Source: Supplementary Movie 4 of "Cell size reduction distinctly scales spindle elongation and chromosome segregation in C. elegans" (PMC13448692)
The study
The authors film living C. elegans embryos by lattice light-sheet microscopy, follow spindle poles and chromosomes in each dividing cell, and ask how spindle and chromosome movements relate to cell size and developmental stage. They compare wild-type embryos with embryos whose size is altered by RNAi.

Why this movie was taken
It shows one embryo of the C27D9.1(RNAi) group (RNAi by feeding, used to obtain embryos larger than wild type), filmed uncompressed at 20 °C from the 2-cell stage. Green: GFP::γ-tubulin, centrosomes. Magenta: both mCherry::histone, chromosomes, and mKate2::PH domain, cell membrane. Upper panel: two-dimensional view, included because the chromosome signal is weak; lower panel: maximum Z-projection of the same embryo. Stacks of 80 planes were taken every 10.3 s; the printed clock (h:min:s) runs from 00:00:00 to 02:51:29 over 252 frames, so file frames are about 41 s apart. Scale bar 10 µm.

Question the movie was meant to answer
How do the cells, their centrosomes and their chromosomes behave over successive divisions in an embryo of this RNAi group?

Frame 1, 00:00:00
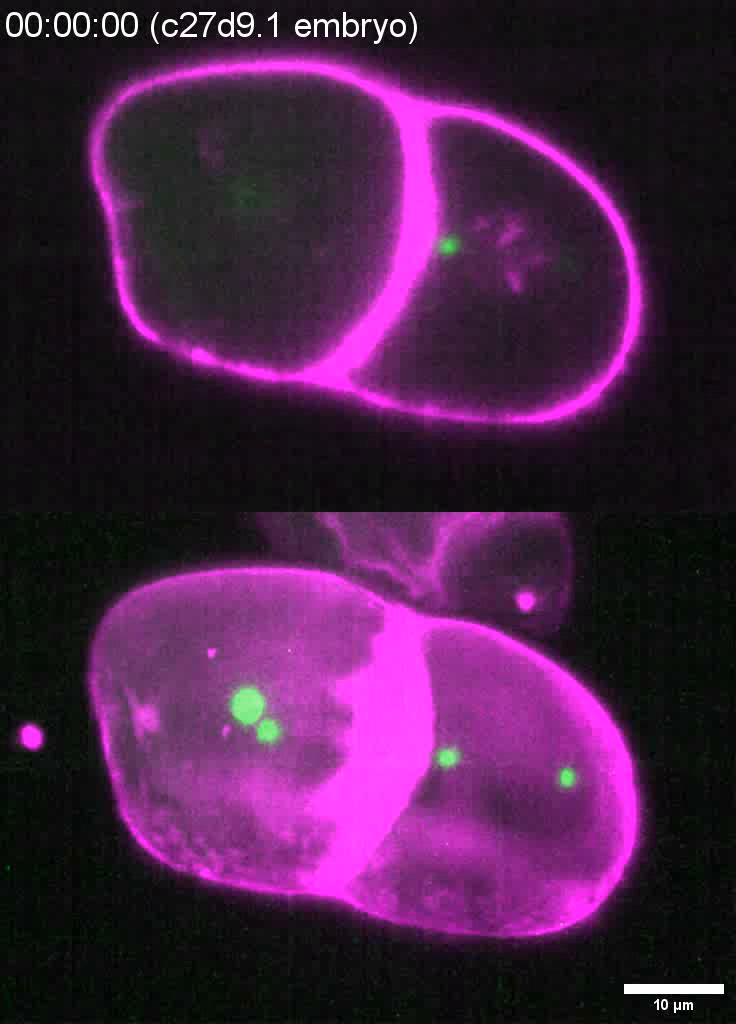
This is a two-cell *C. elegans* embryo, the product of an asymmetric first division: the larger cell, with the larger centrosomes, should be the anterior AB, and the smaller one the posterior germline precursor P1. Each centrosome recruits γ-tubulin to nucleate microtubules. The paired centrosomes build the spindle, motors pulling on astral microtubules from the cortex position and lengthen it, and the cleavage plane forms across its axis. Because these embryos cleave without growing, every round makes smaller cells, a natural series for asking how spindle and chromosome movements scale with cell size. C27D9.1(RNAi) is used to extend that series upward, as in other work that used it to enlarge embryos [PMC12131072]; this embryo is about 56 µm long, against about 44 µm, measured the same way, for the wild-type embryo filmed in this study.

Both cells appear to be in or near mitosis. In P1, histone marks condensed, still scattered chromosomes between two centrosomes about 12 µm apart, suggesting late prophase or prometaphase, with the spindle axis already along the embryo's length. AB's two centrosomes nearly overlap in projection, probably because its spindle lies steeply along the viewing direction, as expected from its transverse division. Their larger γ-tubulin signal fits AB's usual lead over P1 by a couple of minutes, but its chromosomes are too faint to stage. Neither cell shows a furrow.

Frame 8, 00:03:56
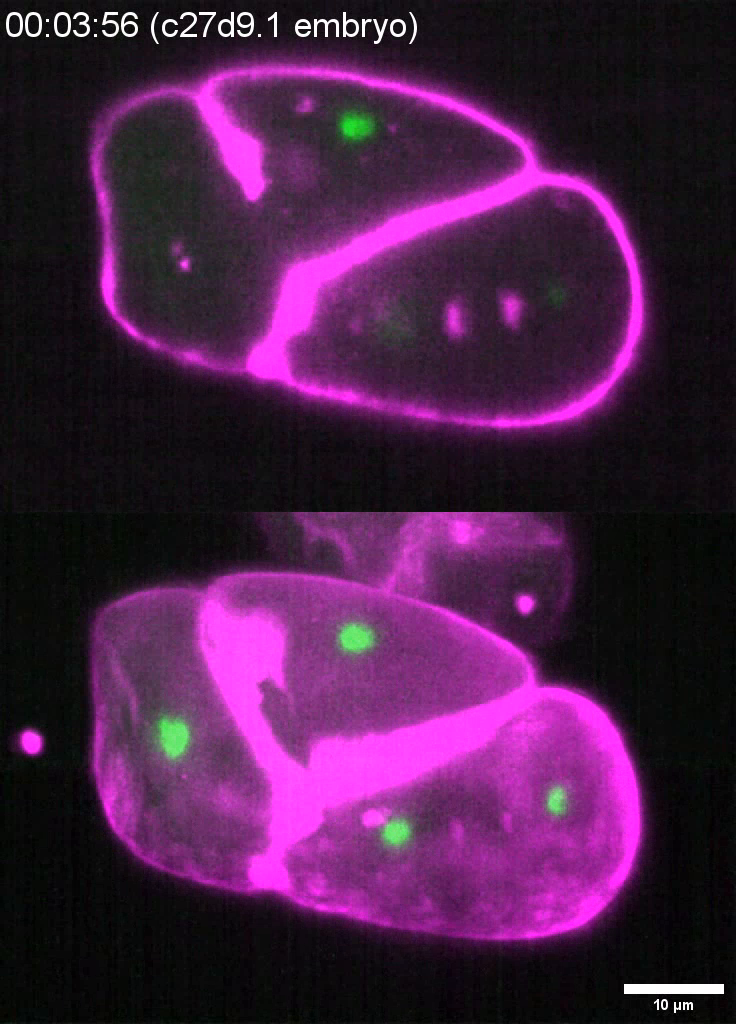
AB has passed through anaphase and is being cut into two cells, presumably ABa and ABp, while P1 follows one step behind. This confirms AB's lead. AB's poles, overlapping at 30 s, are about 13 µm apart in projection by 1:12 and 19 µm by 1:53, so its spindle has swung obliquely into view. The AB-P1 contact tilts with it, and one AB daughter spreads over P1. Two causes have been proposed for this skew in wild type: the lengthening spindle runs out of room inside the eggshell, or chiral counter-rotating cortical flows turn the dividing cell, which has the stronger support in the AB lineage [PMC7394549]. Nothing here reports cortical flow, so either could act. By 2:34 AB has two chromatid masses, and by 3:15 a furrow enters mainly from the side away from P1. At 3:56 it is deep but still open in the section.

P1's chromosomes align into a plate by 1:53, begin to split around 2:34, and lie about 2 µm apart at 3:15 and 6 µm at 3:56. P1's poles hold near 12 µm until the split, then reach about 16 µm, as expected if cohesin loss frees sister chromatids while cortical pulling and midzone sliding lengthen the spindle. P1 has not furrowed.

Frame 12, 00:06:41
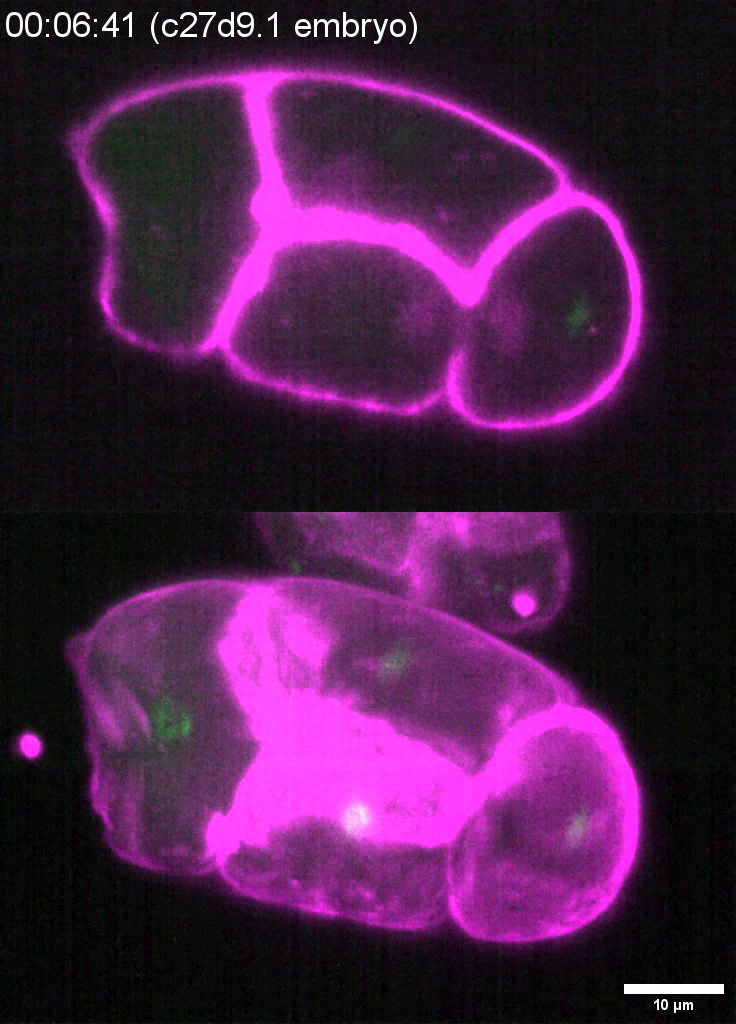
P1 is now dividing into EMS, beside the AB daughters, and the germline precursor P2 at the posterior end, so the embryo is reaching four cells. AB's furrow seals in the section by about 5:19. P1's furrow starts from the side facing AB at 5:19, joins from the free surface at 6:00, and is nearly closed at 6:41. The actomyosin ring thus closes unevenly.

P1's poles continue separating but slow down, reaching about 20 µm at 5:19 and 22 µm at 6:41. P1's compact posterior chromatid mass fades from 5:19, and by 6:41 a diffuse histone patch flanks the furrow on each side, about 8 µm apart. The chromatin is presumably decondensing in reforming nuclei.

In AB's daughters, γ-tubulin dims and the anterior cell's centrosome becomes ragged. This fits mitotic exit, when falling mitotic kinase activity and microtubule pulling disperse the pericentriolar material. P2's centrosome also weakens; EMS's overlaps bright membrane, so its level is unreliable.

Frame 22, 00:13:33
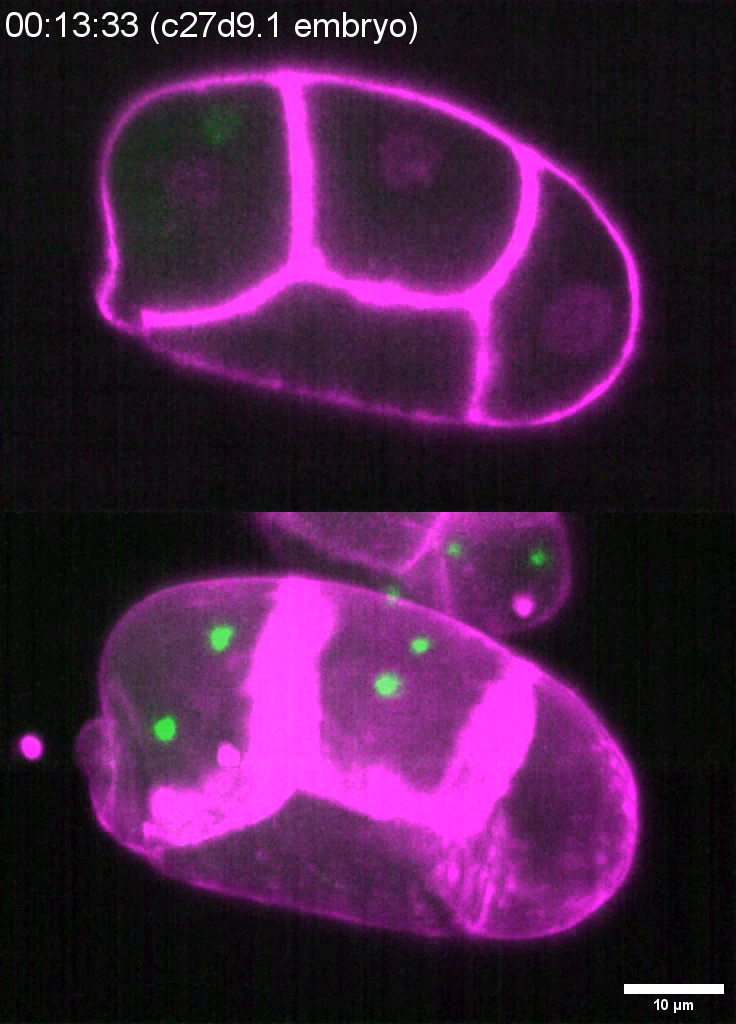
The embryo completes the four-cell stage, and the two AB daughters re-enter mitosis ahead of EMS and P2. P1's furrow seals by 8:04. The old γ-tubulin foci then fade in EMS and P2 and do not return by 13:33, while round histone-marked nuclei reappear in ABa, ABp and P2.

In ABa, two compact centrosomes emerge close together at 10:07, about 3 µm apart. They separate to 9 µm by 12:11 and 11 µm by 13:33, brightening around a centred nucleus, which suggests prophase. Dynein on the nuclear envelope and cortical pulling probably drive this, while rising PLK-1 activity expands the pericentriolar material. ABp's poles reach only 5 µm in projection and overlap its nucleus, so the pair probably lies steeply in depth.

The AB cells also round: ABp now bulges into P2, reversing their interface, and EMS tapers forward beneath ABa. Rising mitotic cortical tension is a likely cause. ABp keeps contact with P2, the source of its fate-setting Notch signal in wild type.

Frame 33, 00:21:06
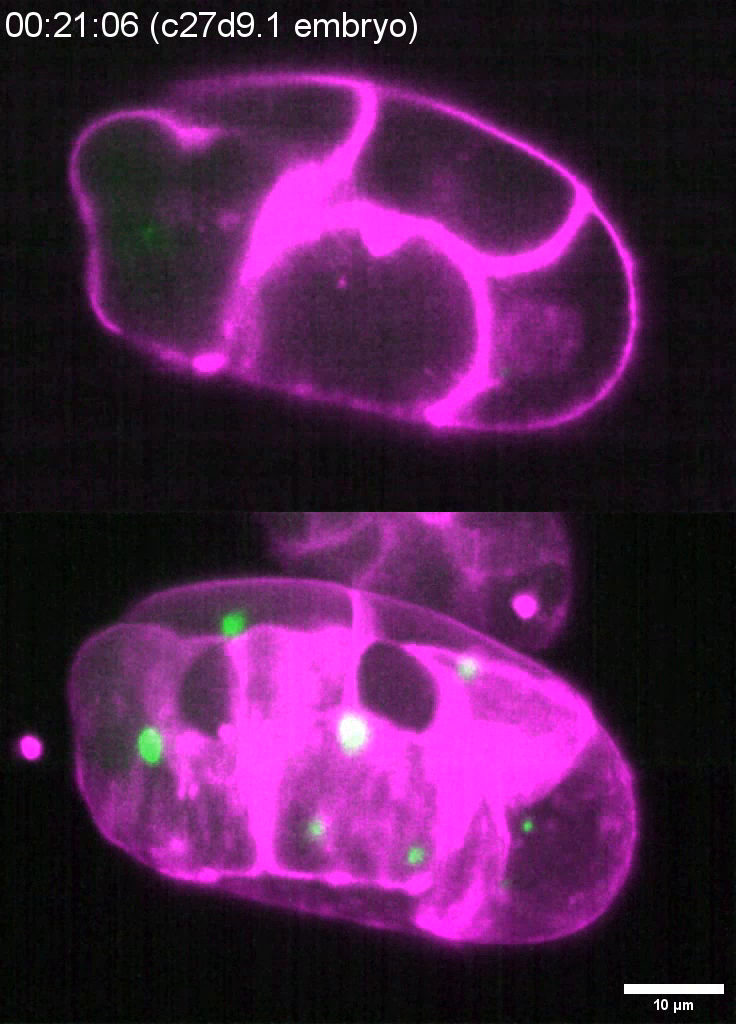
ABa and ABp divide together, on axes nearly at right angles to the embryo's long axis, with EMS and then P2 following. Their centrosome pairs nearly overlap in projection by 16:59, so both spindles lie steeply in depth, as in wild type's left-right divisions. Histone compacts by 16:18. Between 18:22 and 19:44 the poles jump from about 5.5-7 to 13 µm apart in projection, both pairs tilting the same way. Anaphase elongation probably combines here with the chiral cortical flow that skews these cells in wild type [PMC7394549]. By 21:06 each daughter pair is still joined through an opening framed by membrane between the poles, probably the contractile ring seen almost face-on.

EMS regains γ-tubulin foci at 14:56. They separate along the embryo's length to 11 µm by 18:22, then hold while brightening, and EMS rounds up, suggesting mitotic entry. P2's small foci appear around 18:22-19:44 beside an intact-looking nucleus, so the germline lineage remains slowest. ABa's unchanging bright body is probably a polar body, not chromosomes.

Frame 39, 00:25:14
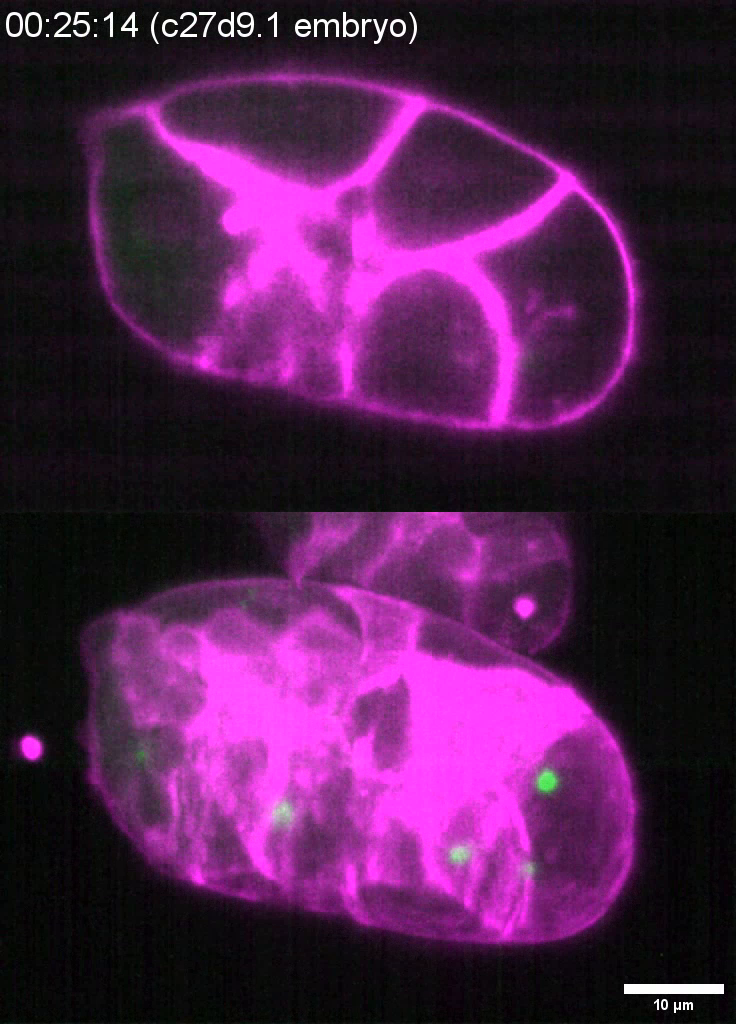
EMS divides along the embryo's length into an anterior cell, presumably MS, and a posterior one, presumably E, which alone touches P2 in the section. Its poles draw in from about 10 µm at 21:06 to 8.5 µm at 21:48, then separate steadily, to 11 µm by 22:29 and 18 µm by 25:14. This suggests anaphase onset near 22:00, though its chromosomes are too faint to confirm it. A furrow dents the free surface at 24:32, and a partition crosses the section one frame later. In wild type, Wnt and Src signals from P2 orient this spindle and specify E.

Both AB contractile rings constrict from openings several micrometres wide at 21:06 to nearly closed by 23:10. γ-Tubulin fades at the AB poles, and the bulging anterior daughter flattens against the shell, consistent with mitotic exit and falling cortical tension. This yields four staggered AB cells.

P2 now enters mitosis: its diffuse histone turns granular by 23:10 and thread-like by 25:14, suggesting prometaphase, with poles about 9 µm apart. Its pole nearer EMS carries only about a third of the other's γ-tubulin signal, perhaps an early asymmetry, or just membrane overlap and depth.

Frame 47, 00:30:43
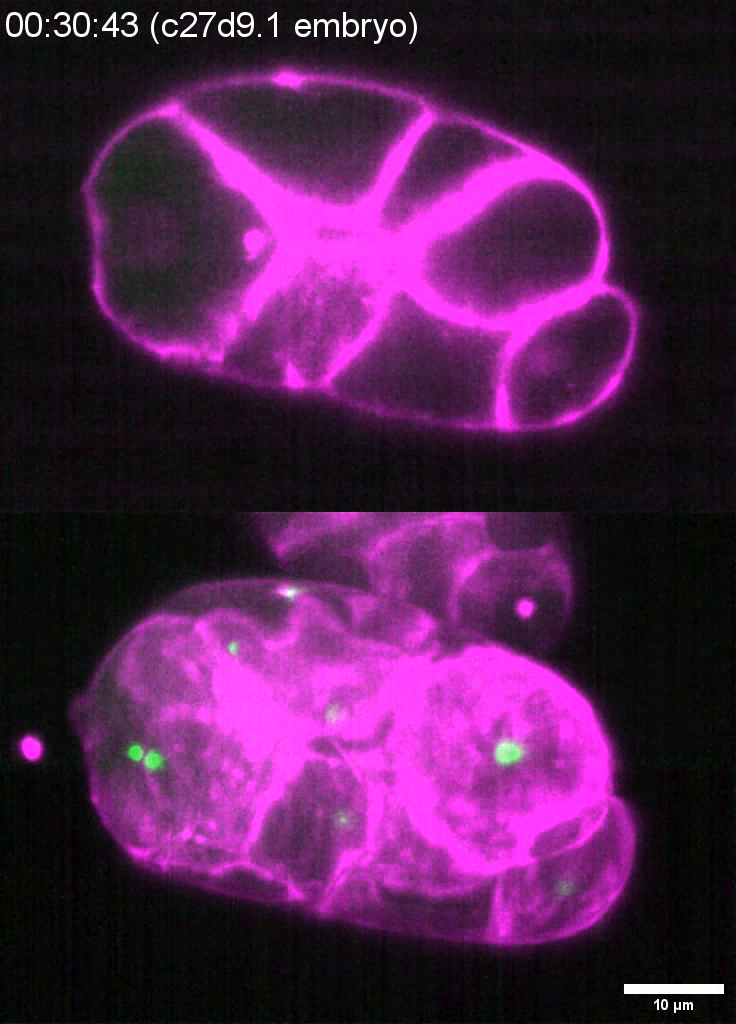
P2 divides unequally, completing the second round and presumably making somatic C and the smaller germline precursor P3. Its scattered chromosomes align into a plate by 27:17 and split by 27:58, as the poles jump from about 9 to 12 µm apart, then slow to about 15 µm by 30:43. A furrow starts denting the free surface at 28:40 and seals in the section by 30:43; the small cell's histone then turns diffuse, suggesting nuclear reformation. The smaller daughter lies against E, fitting the wild-type P2 polarity that places P3 there. The C-side centrosome carries about twice the γ-tubulin of the P3-side one in metaphase and nearly five times by 30:43. In this study's wild-type movie, however, P2's poles match until late anaphase, and then the P3-side one fades first. The faster fading may thus be general, while the earlier difference could be depth or particular to this embryo.

P2 also rounds and pushes into E, reversing their interface, probably because mitotic P2 stiffens while E relaxes; EMS's poles continue apart to about 20-22 µm before their γ-tubulin fades.

The AB lineage is already preparing its next division. In the anterior daughter, paired foci brighten beside a still-intact-looking nucleus, suggesting centrosome maturation before or in early prophase; foci strengthen in another AB cell too.

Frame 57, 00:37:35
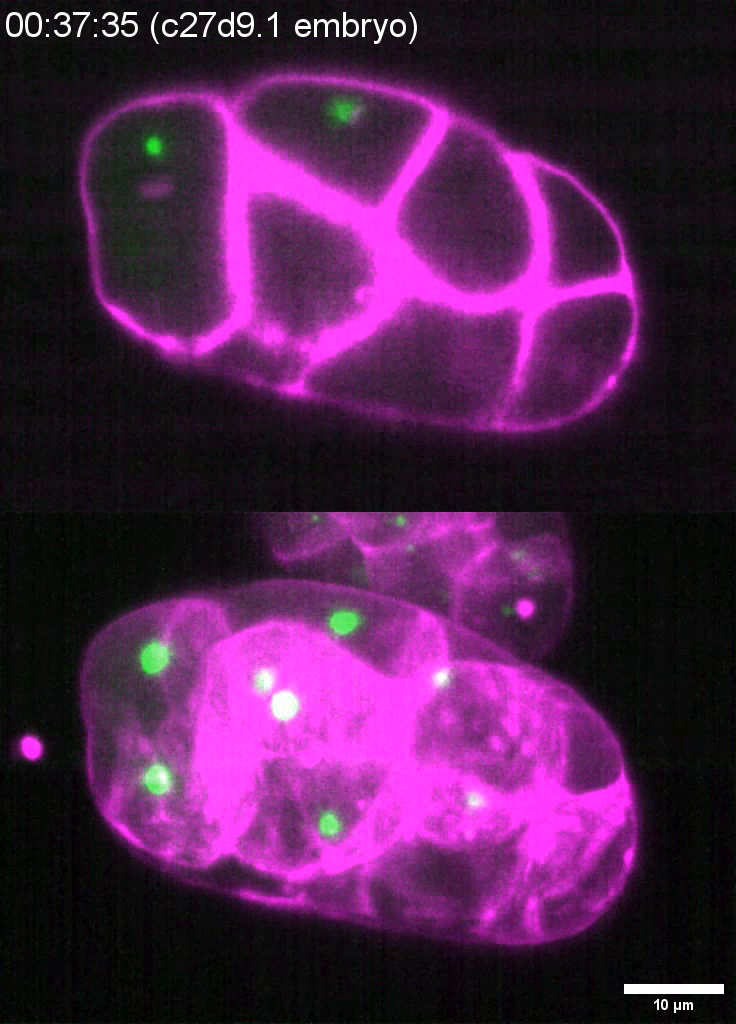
The AB lineage enters its next mitosis, and the anterior AB daughter leads, reaching probable anaphase. Its centrosomes separate from about 2 to 10 µm by 34:09 around a diffuse nucleus. By 35:32, histone forms a thin plate across the spindle and the projected poles lie only 7 µm apart. This shortening could reflect poles drawing together as kinetochore microtubules engage after nuclear envelope breakdown, or a tilt in depth. Spacing then rises from 8 to 12 µm between 36:13 and 37:35, and the histone bar lies nearer one pole, so sister sets have probably separated, though the other set is not visible. The cell straightens along its spindle axis but has not furrowed.

γ-Tubulin also strengthens in other AB cells, consistent with near-synchronous mitosis, though pole pairs are hard to assign in projection.

C's large centrosome dims by 34:09, fitting mitotic exit. C narrows in the section as a neighbouring cell, probably AB-derived, bulges toward it, consistent with C relaxing after division. P3 stays in interphase-like quiet.

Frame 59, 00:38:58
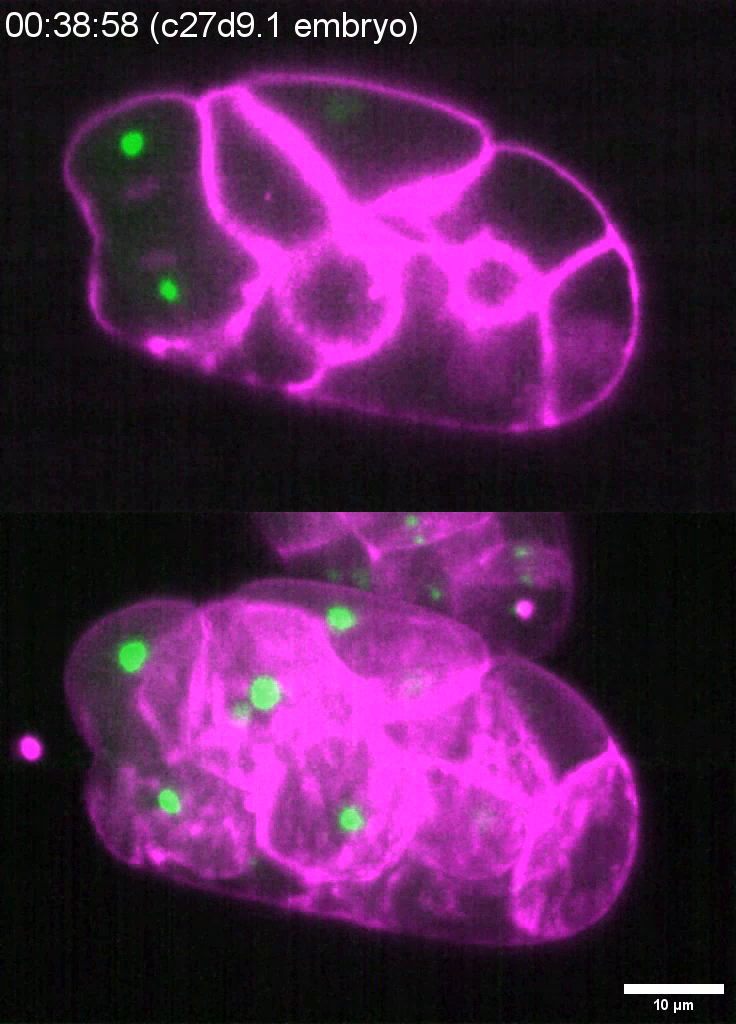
The AB lineage is passing through near-synchronous anaphase, and its most anterior cell is starting cytokinesis. Both of this cell's chromatid masses are now visible, about 6.5-7 µm apart from 38:16, which confirms the inferred separation. Its poles continue apart from 12 to 14 to 15 µm, consistent with cortical pulling and midzone elongation. By 38:58 a furrow dents the free surface between the masses, where central spindle and astral signals normally focus RhoA and actomyosin. The contact side has not clearly furrowed, so ingression is again one-sided.

The AB-derived cell behind it lengthens at 38:16, and membrane divides its section into two profiles by 38:58, probably a furrow. The AB cell beside C shrinks in the section to a ring, perhaps a contractile opening or a daughter's cap cut obliquely. C widens into the vacated space, reversing its earlier narrowing and supporting passive deformation by mitotic neighbours. The dorsal AB cell extends backward. P3 shows no mitotic sign.

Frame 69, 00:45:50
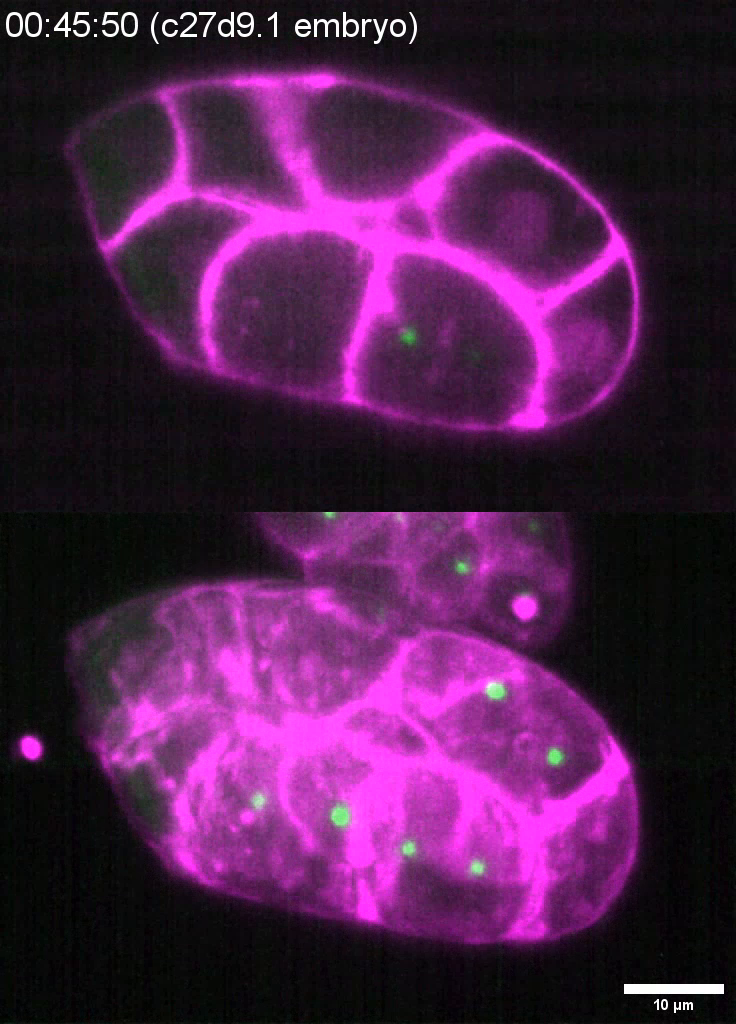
The AB lineage exits mitosis as MS, E and then C enter it, so the staggered cell-cycle clocks continue. The anterior AB cell's furrow meets the far side by about 42:24. γ-Tubulin fades from its poles and the other large AB foci by 45:50, and the new anterior daughters flatten against the shell. Presumably eight AB cells now exist, though not all can be counted. The ring beside C shrinks out of the section by 42:24, fitting either ring closure or a withdrawing cap.

MS and E round up and fill the space beneath the AB cells, probably as mitotic tension rises. MS's poles stay about 9 µm apart until 43:46, close to 7 µm by 44:27-45:08, and widen again to 8 µm at 45:50. E's pair turns from transverse at 42:24 to nearly along the embryo's length by 45:50, likely through dynein pulling on astral microtubules, and closes from about 9 to 7 µm. E's diffuse nucleus then becomes a small histone bar between the poles, suggesting prometaphase or metaphase. Both spindles thus appear to shorten as they assemble, unless they tilt in depth.

C's foci appear around 42:24 and separate to 9 µm around a still-diffuse nucleus, suggesting prophase. P3 remains without clear foci.

